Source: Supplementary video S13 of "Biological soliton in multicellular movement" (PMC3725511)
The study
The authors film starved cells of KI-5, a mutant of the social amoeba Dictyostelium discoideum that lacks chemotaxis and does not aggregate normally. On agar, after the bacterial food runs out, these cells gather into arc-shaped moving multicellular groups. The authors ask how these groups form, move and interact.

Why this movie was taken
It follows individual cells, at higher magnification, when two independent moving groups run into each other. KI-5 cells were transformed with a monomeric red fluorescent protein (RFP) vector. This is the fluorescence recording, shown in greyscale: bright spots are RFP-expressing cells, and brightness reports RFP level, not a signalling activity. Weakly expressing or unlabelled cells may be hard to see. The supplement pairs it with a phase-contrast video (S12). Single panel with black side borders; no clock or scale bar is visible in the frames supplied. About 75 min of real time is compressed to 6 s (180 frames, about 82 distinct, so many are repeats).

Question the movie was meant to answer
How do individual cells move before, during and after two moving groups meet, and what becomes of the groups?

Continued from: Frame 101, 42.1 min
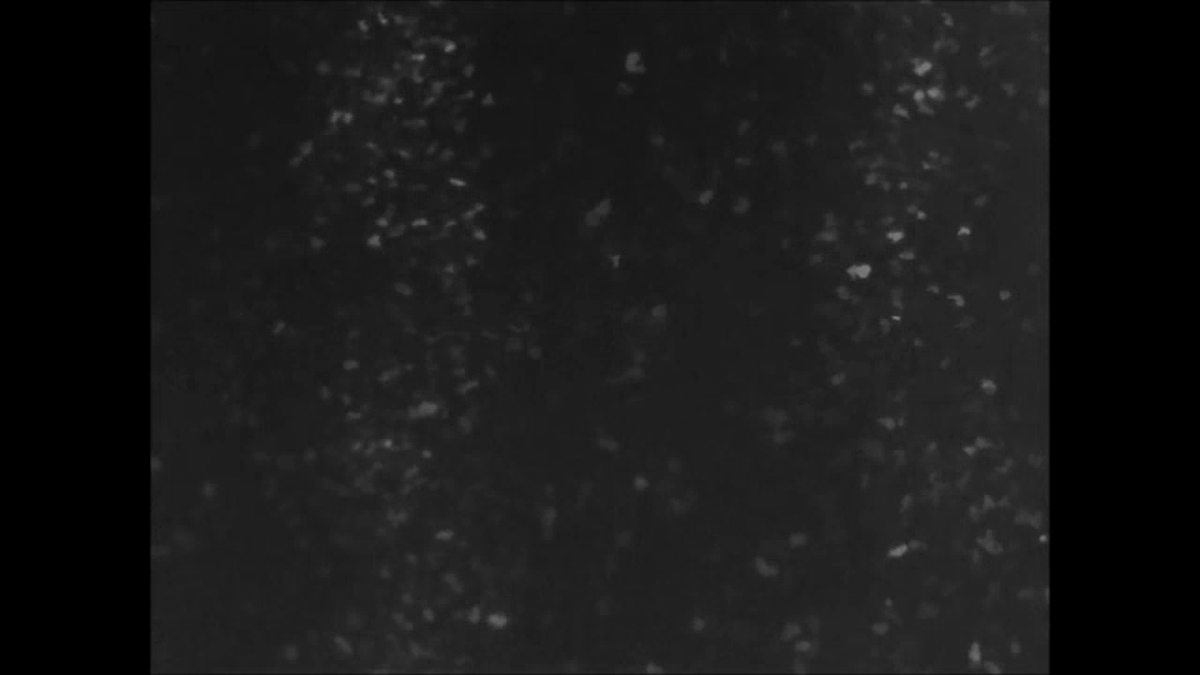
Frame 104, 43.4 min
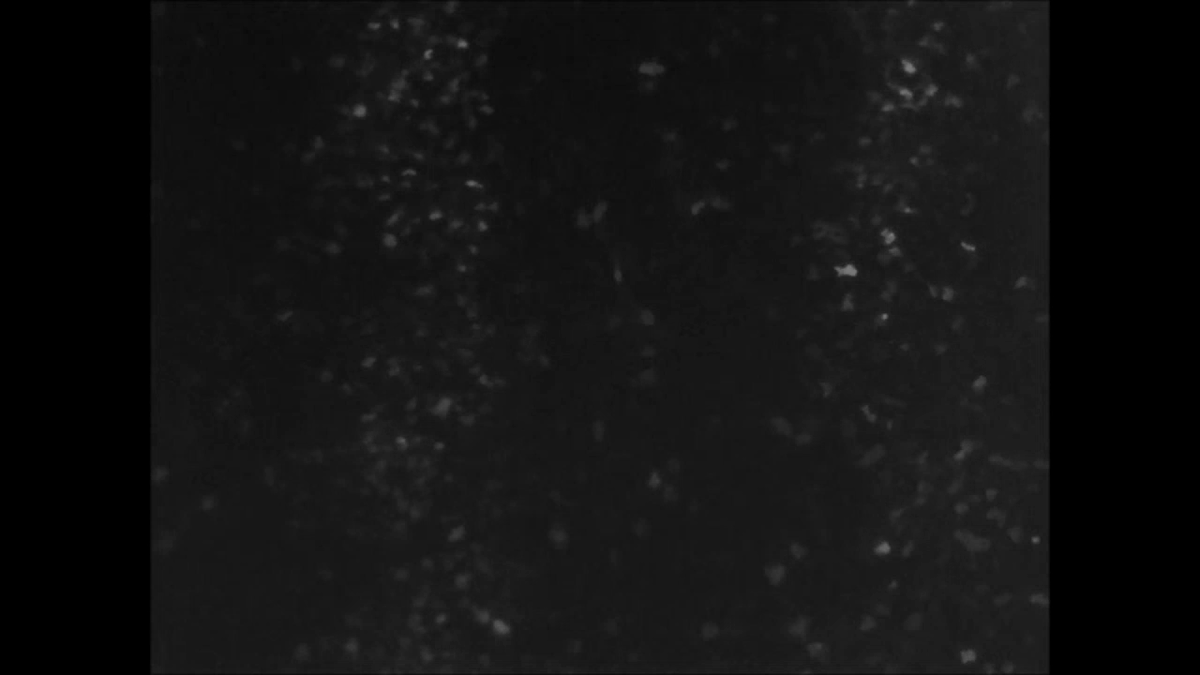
Both groups are still marching toward each other, and their cells still share a heading within each group. Throughout the left band, bright cells shift inward by about one body length with their spacing little changed, so the alignment is not confined to the leading edge.

In the second group, the bright front pair stays together as it advances. Just behind it, two cells close up across the line of travel rather than in file. Another deeper in the group moves mostly sideways while elongating, so this group tolerates more individual steering, perhaps because its visible cells are sparser.

Between the groups, contacts keep turning over: the pressed central pair resolves into two adjoining cells, while another pair draws together. The large lower cell barely advances as the band member behind closes in, so close approach from behind has not yet recruited it. A wide gap remains, and neither group visibly responds to the other.

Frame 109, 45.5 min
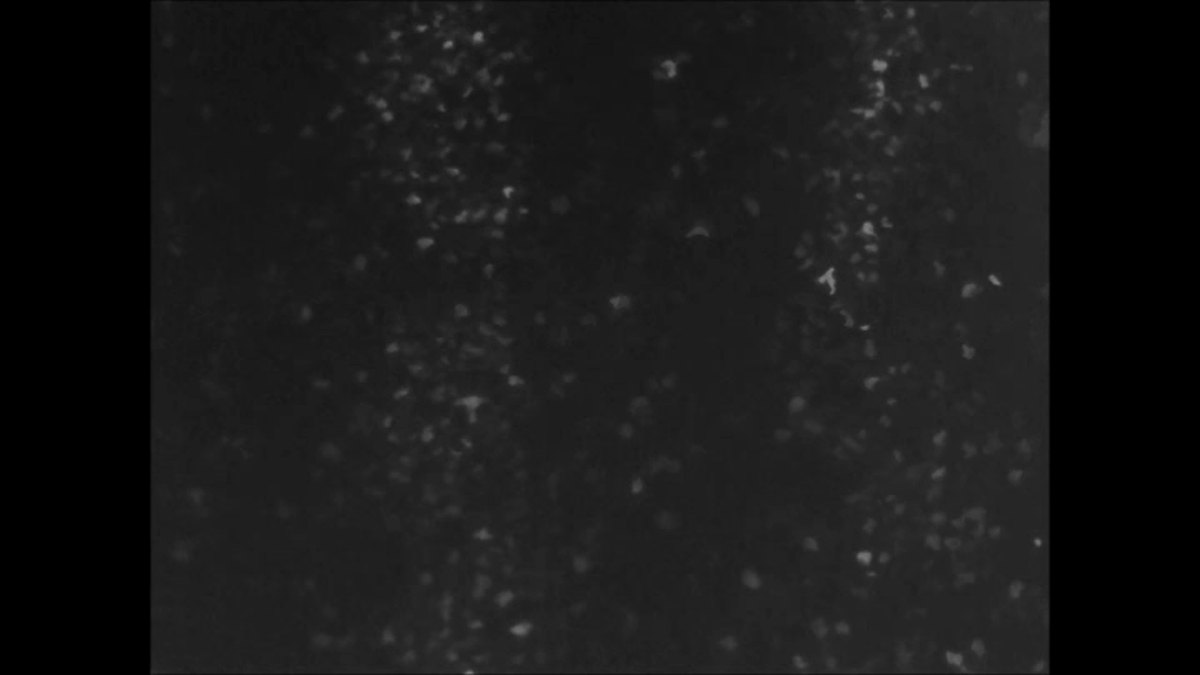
The left band now appears to recruit a cell that lay ahead of it. The large lower cell, which had barely advanced as a band member closed in behind, is touching or almost touching that neighbour at 43.4 min. It then throws out a bent extension and by 45.5 min has moved more than a body length along the band's heading. Contact at its rear may have set its new front, as tail-following would, although a spontaneous turn or hidden neighbours could also explain it. The band itself advances by about two body lengths.

In the second group, upper cells that were loosely ringed at 43.4 min now stack across the line of travel. The group as a whole narrows only slightly, so this is mainly a rearrangement inside it. Lateral contacts may bring neighbours into a common front.

Individual cells still reshape within this advance. The bright front pair swings out of file into one branched outline; overlapping cells or competing protrusions could explain this. Behind it, one cell or tight pair stretches into a bent rod, then becomes compact. A bright cell at the rear travels outward, so not every nearby cell shares the heading.

In the gap, two pairs part, showing again that contact there is temporary. The gap narrows, but the groups have not met.

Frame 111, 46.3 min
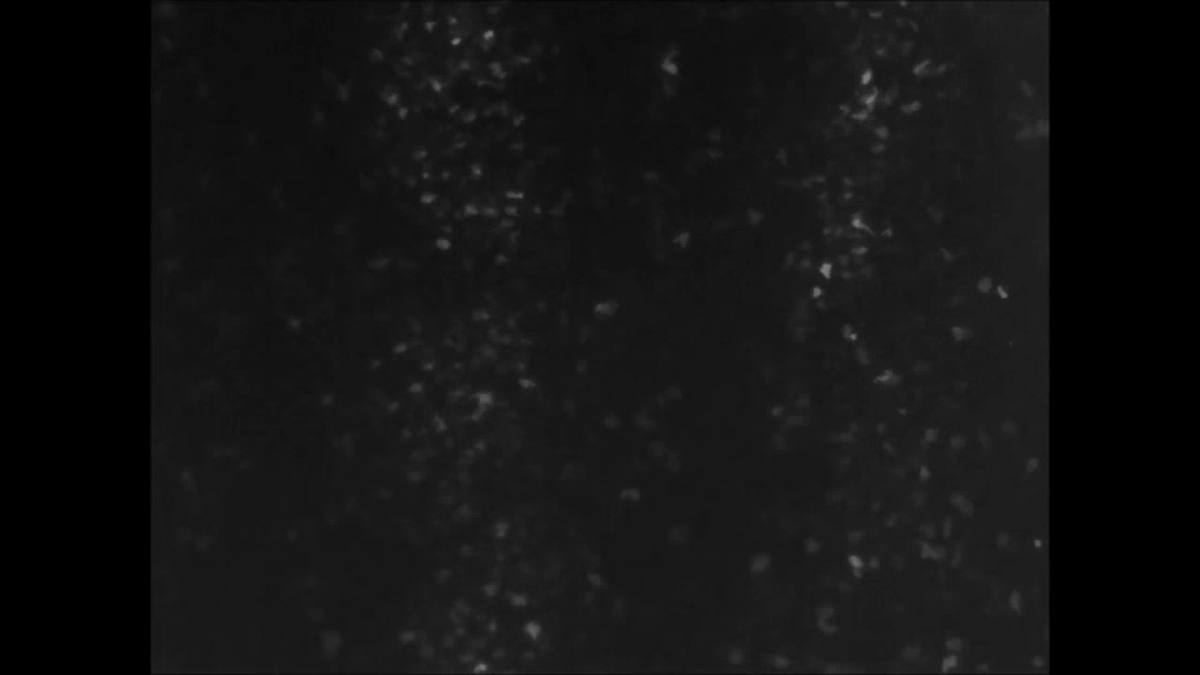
The second group's front pair separates without abandoning the advance. Its branched outline resolves into two compact cells lying across the line of travel, so the branching at 45.5 min was probably two overlapping cells rather than competing protrusions. Both stay at the leading edge, so their end-to-end contact is not needed moment by moment to hold a heading, though hidden neighbours may still touch them. Just behind, a bright cell moves inward with a thin tail trailing outward, the shape expected when actin drives the front and the rear is slow to detach.

At this group's rear, the outward-moving bright cell continues, and a dimmer cell moves the same way behind it. This could be contact following away from the group, or two independent strays.

The left band advances about one more body length with its spacing largely kept. The large lower cell moves with it by the same amount, so the heading it took up has lasted beyond one step. In the gap, two cells move toward the band, so its approach does not repel them. The groups have not met; the field-wide dimming does not indicate RFP loss.

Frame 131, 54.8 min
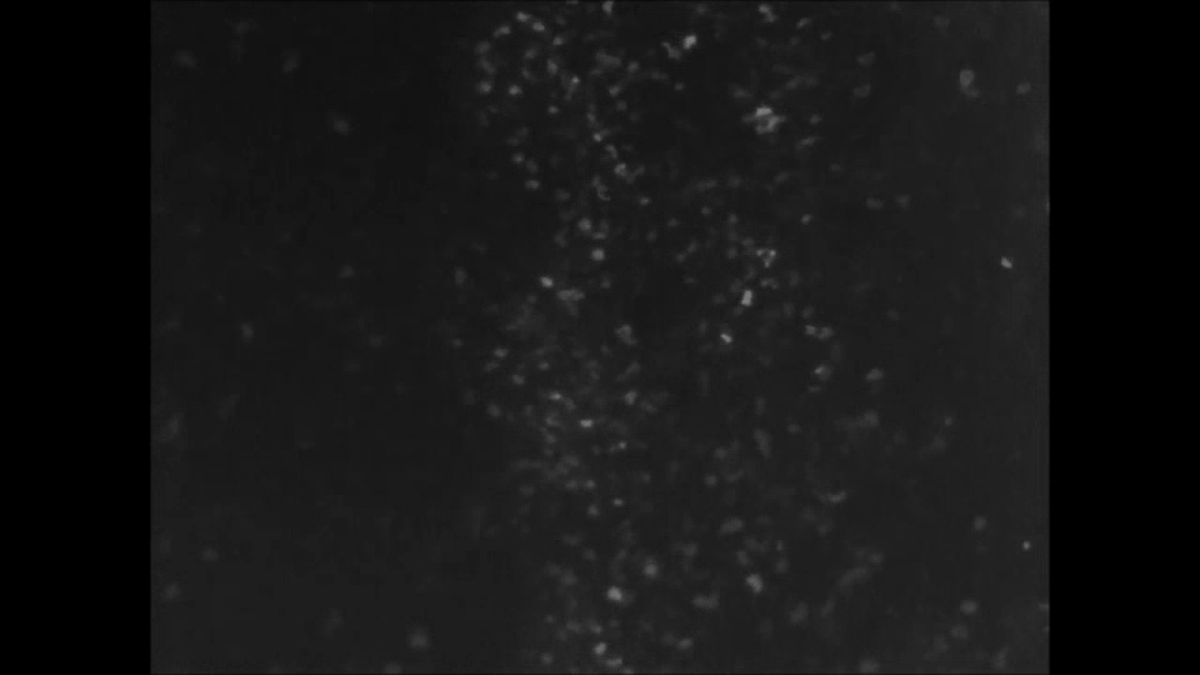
The two groups are now making first contact, and neither has visibly slowed or turned. The left band advances seven to eight body lengths in about 8.5 min, the same pace as before, and its upper and lower halves close into a more continuous front. The second group is a little slower, covering about four-fifths of that distance. By 54.8 min dim cells bridge much of the gap, so the leading fringes are meeting along part of their length, but whether they interleave or pass cannot yet be told.

The left band gathers cells as it goes. The recruited large lower cell travels inside it throughout, two of the scattered cells between the groups reach it and are lost among its members, and the ground behind it holds only about half as many labelled cells as before it came. In other work on this mutant, cells join such bands at the front and leave at the back (PMC7213982); here joining seems to outweigh leaving.

Within the second group, contacts vary without disturbing the heading. Several bright cells in its upper part gather into a tight clump and travel inward together, probably held by adhesion, while the leading bright pair drifts farther apart yet keeps advancing. The bright rear stray moves outward until about 50.6 min, then turns back inward, which suits independent wandering better than lasting departure.

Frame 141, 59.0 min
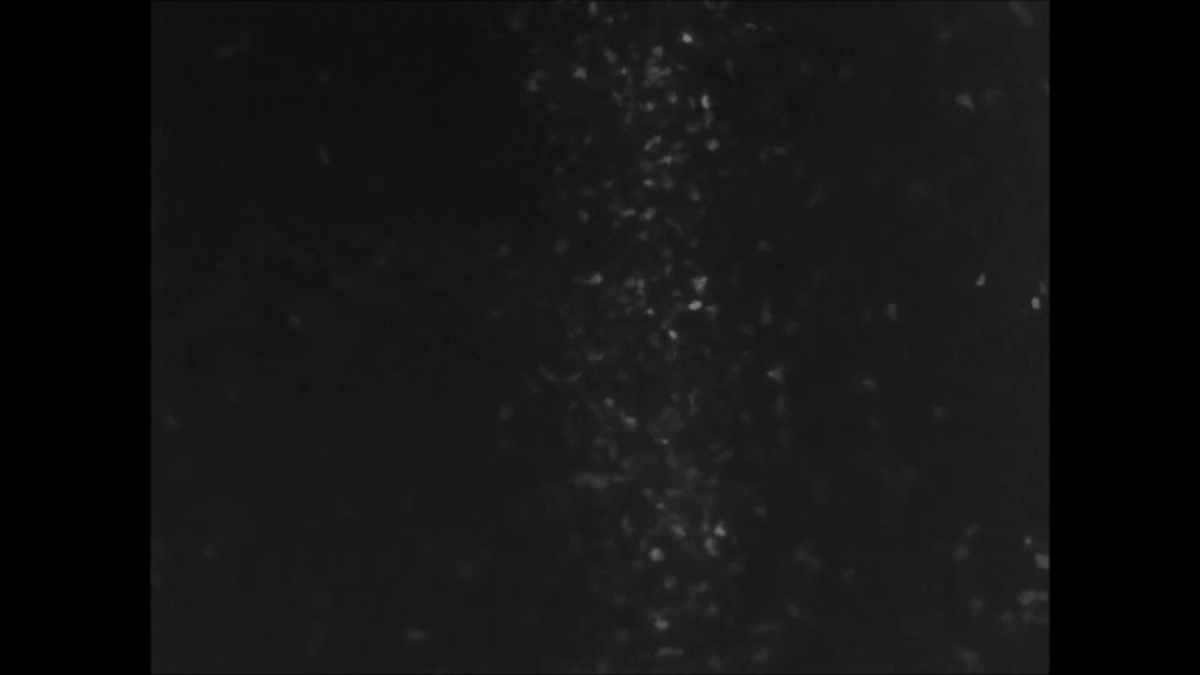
The two groups now overlap along most of their length, and their cells keep crawling, so contact brings neither a visible halt nor a rebound. The gap between them fills by about 56 to 57 min, and by 59 min labelled cells form one dense band roughly half as wide as the two groups together had been. It narrows because the rear cells of both groups keep moving inward, as they would if each still followed its original heading.

The second group's bright leading pair moves inward at close to its earlier pace, first stretching along its path and then becoming compact, and ends within the shared band. The tight upper clump loosens from 56 min and splits into separate cells as it enters the crowd, so its adhesion is reversible; jostling or competing contacts probably pulled it apart.

Interleaving now looks likelier than blocking. A single band, however, does not mean fusion: whether the groups merge or pass through depends on whether these cells emerge on the far side.

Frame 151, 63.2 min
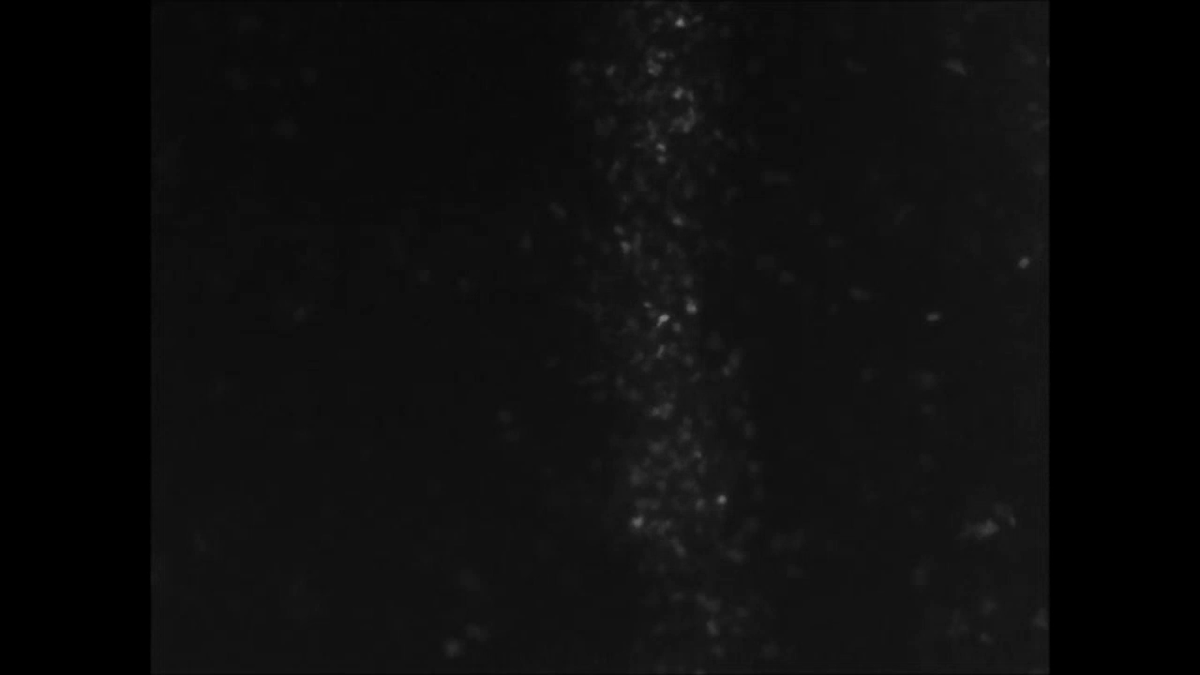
The two groups are jamming. The shared band narrows to about three-fifths of its width at 59 min as trailing cells crawl in, but the inflow is now failing. Cells on both rims, which stepped inward by nearly a body length per minute at 58 to 60 min, slow sharply by 61 to 63 min, and in the core net movement across the band is close to zero. The paired phase-contrast recording shows the crowd rising into thick, bright-sided ridges, so cells are probably heaping up on one another. Crowding and contact with oncoming cells would stall protrusions in this way.

Bright cells show what happens individually. Of two bright neighbours from the second group, one keeps moving inward but more slowly, while the other stops by about 61.6 min and then moves mainly along the band; they nearly touch, then part. Lower down, another bright second-group cell swings along the band, reaches its farthest point near 61.6 min and begins to edge back. The large cell recruited earlier by the left band does the mirror image: it stops near 60 min and starts back toward that group's trailing rim. Some cells are therefore turning round rather than passing.

A bright stray well behind the second group still moves inward at nearly the old pace, so crawling itself is not failing. The final dimming affects the whole field and does not indicate RFP loss.

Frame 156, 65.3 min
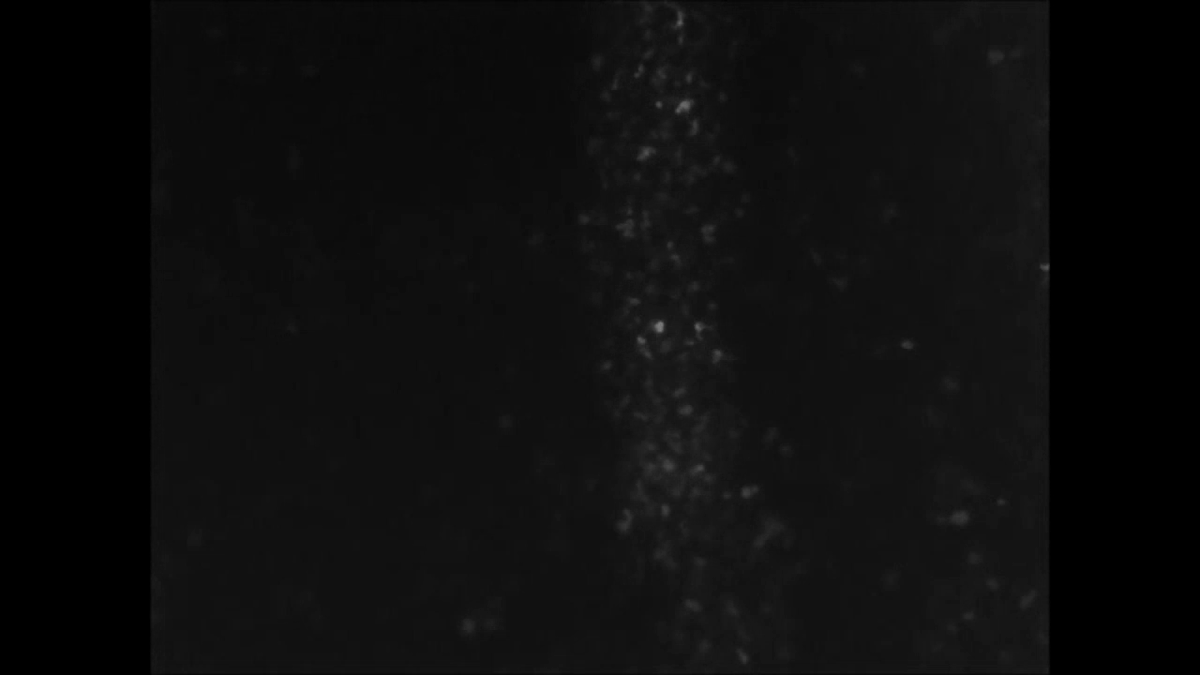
The jam is at its stillest and is starting to loosen. Cells on both rims now make almost no net movement across the band, although they keep changing shape and neighbours, so they are stalled in progress rather than immobile. The lower half begins to spread on the second group's side. Here a bright cell travels outward at close to one body length per minute. It can be followed from the second group's own advance, so it has turned round: its exit is not passage of a left-group cell. A pair of dimmer cells just above it also moves outward and stands clear of the crowd; their origin is unknown.

On the opposite rim, the large cell recruited earlier by the left band edges outward by about a body length, again back the way it came. A reversal on each side shows that head-on crowding can turn a cell's polarity, as contact inhibition of locomotion would, though being squeezed out of the heap could look similar.

Elsewhere the cells remain mixed. Of the two brightest mid-band cells, both from the second group, one hardly advances and the other moves mostly along the band. Behind the second group, one stray still crawls inward while another heads outward. No coherent group has re-emerged, and the dimming between frames affects the whole field.

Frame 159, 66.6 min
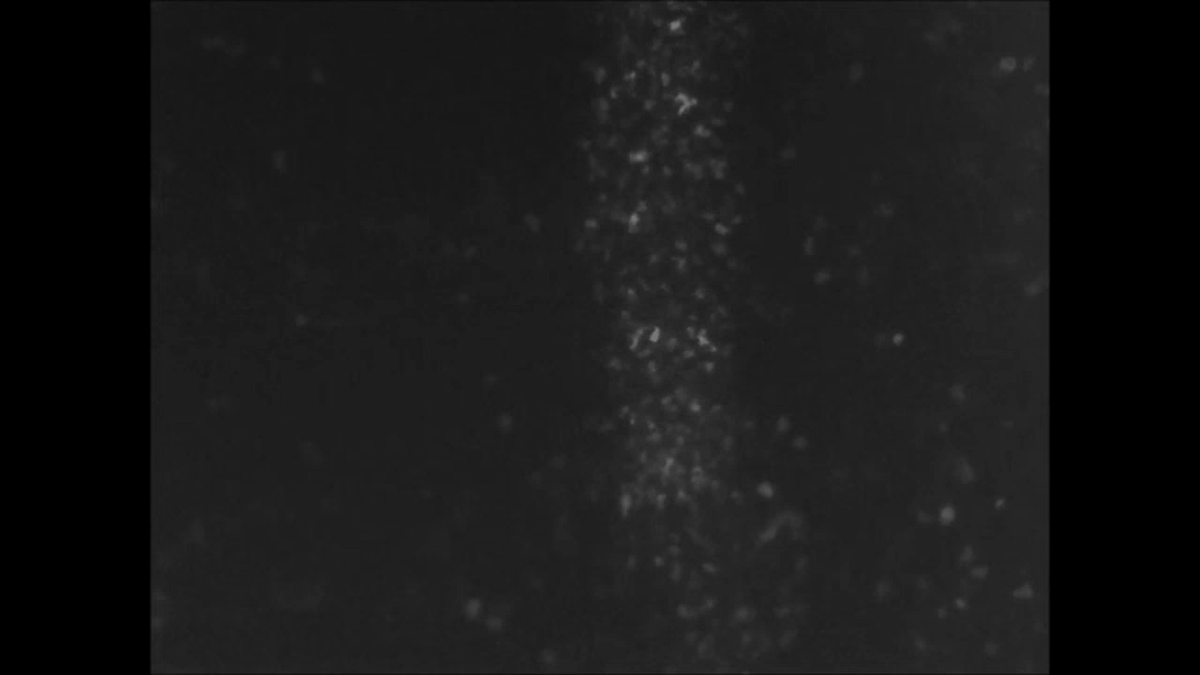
The crowd is now letting go on both sides. On each rim the labelled cells begin to step outward together, so the stalled cells have taken up outward headings. On the second group's side, the bright cell that turned round crawls out by more than another body length, and the dimmer pair above it keeps pace, moving obliquely along the band as well. Below them, a long labelled cell or tight file bends and extends its outer end the same way. Several neighbours leaving together makes a chance turn less likely, but it does not show that they came through from the left group, since the one cell among them that can be traced did not.

On the other lower rim, the large cell recruited earlier by the left band moves along the band rather than outward. Higher up, one bright cell edges toward that side while another moves the other way, as expected if both headings coexist in the crowd. The outgoing cells are therefore probably a mixture of those that got through and those that turned back.

Two strays behind the second group still crawl inward, and no separate group has re-emerged. The field-wide brightening makes the band look fuller but does not show RFP gain.

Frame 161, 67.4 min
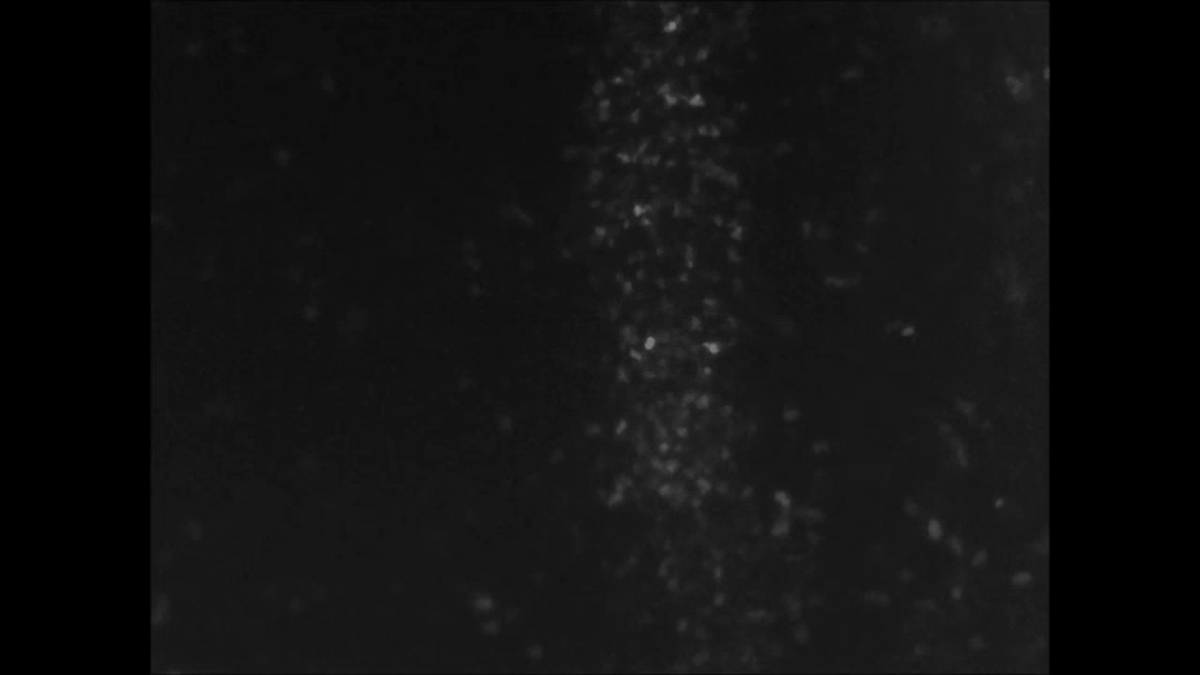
Cells leave the band on both sides, as individuals rather than as a cohesive front. On the second group's side, the bright cell that turned round advances by about another body length. The long outline below it breaks up: one part continues outward while another now touches the bright cell, so it was probably a tight file rather than one long cell. The dimmer pair above also separates, with one member outpacing the other. Adhesion therefore gives way while the shared direction persists.

Along the opposite rim, dim cells shift outward by about a body length, and one just beyond it stretches and moves in the same direction. The outflow is thus roughly symmetrical. That would follow whether the cells have crossed the band or been turned back by it, and only traced cells can separate the two.

Mid-band, the two brightest cells, both from the second group, begin to take opposite courses: one edges back toward its own group's rear, while the other rounds up and barely advances along its old heading. The overlap remains dense and no separate group has re-emerged.

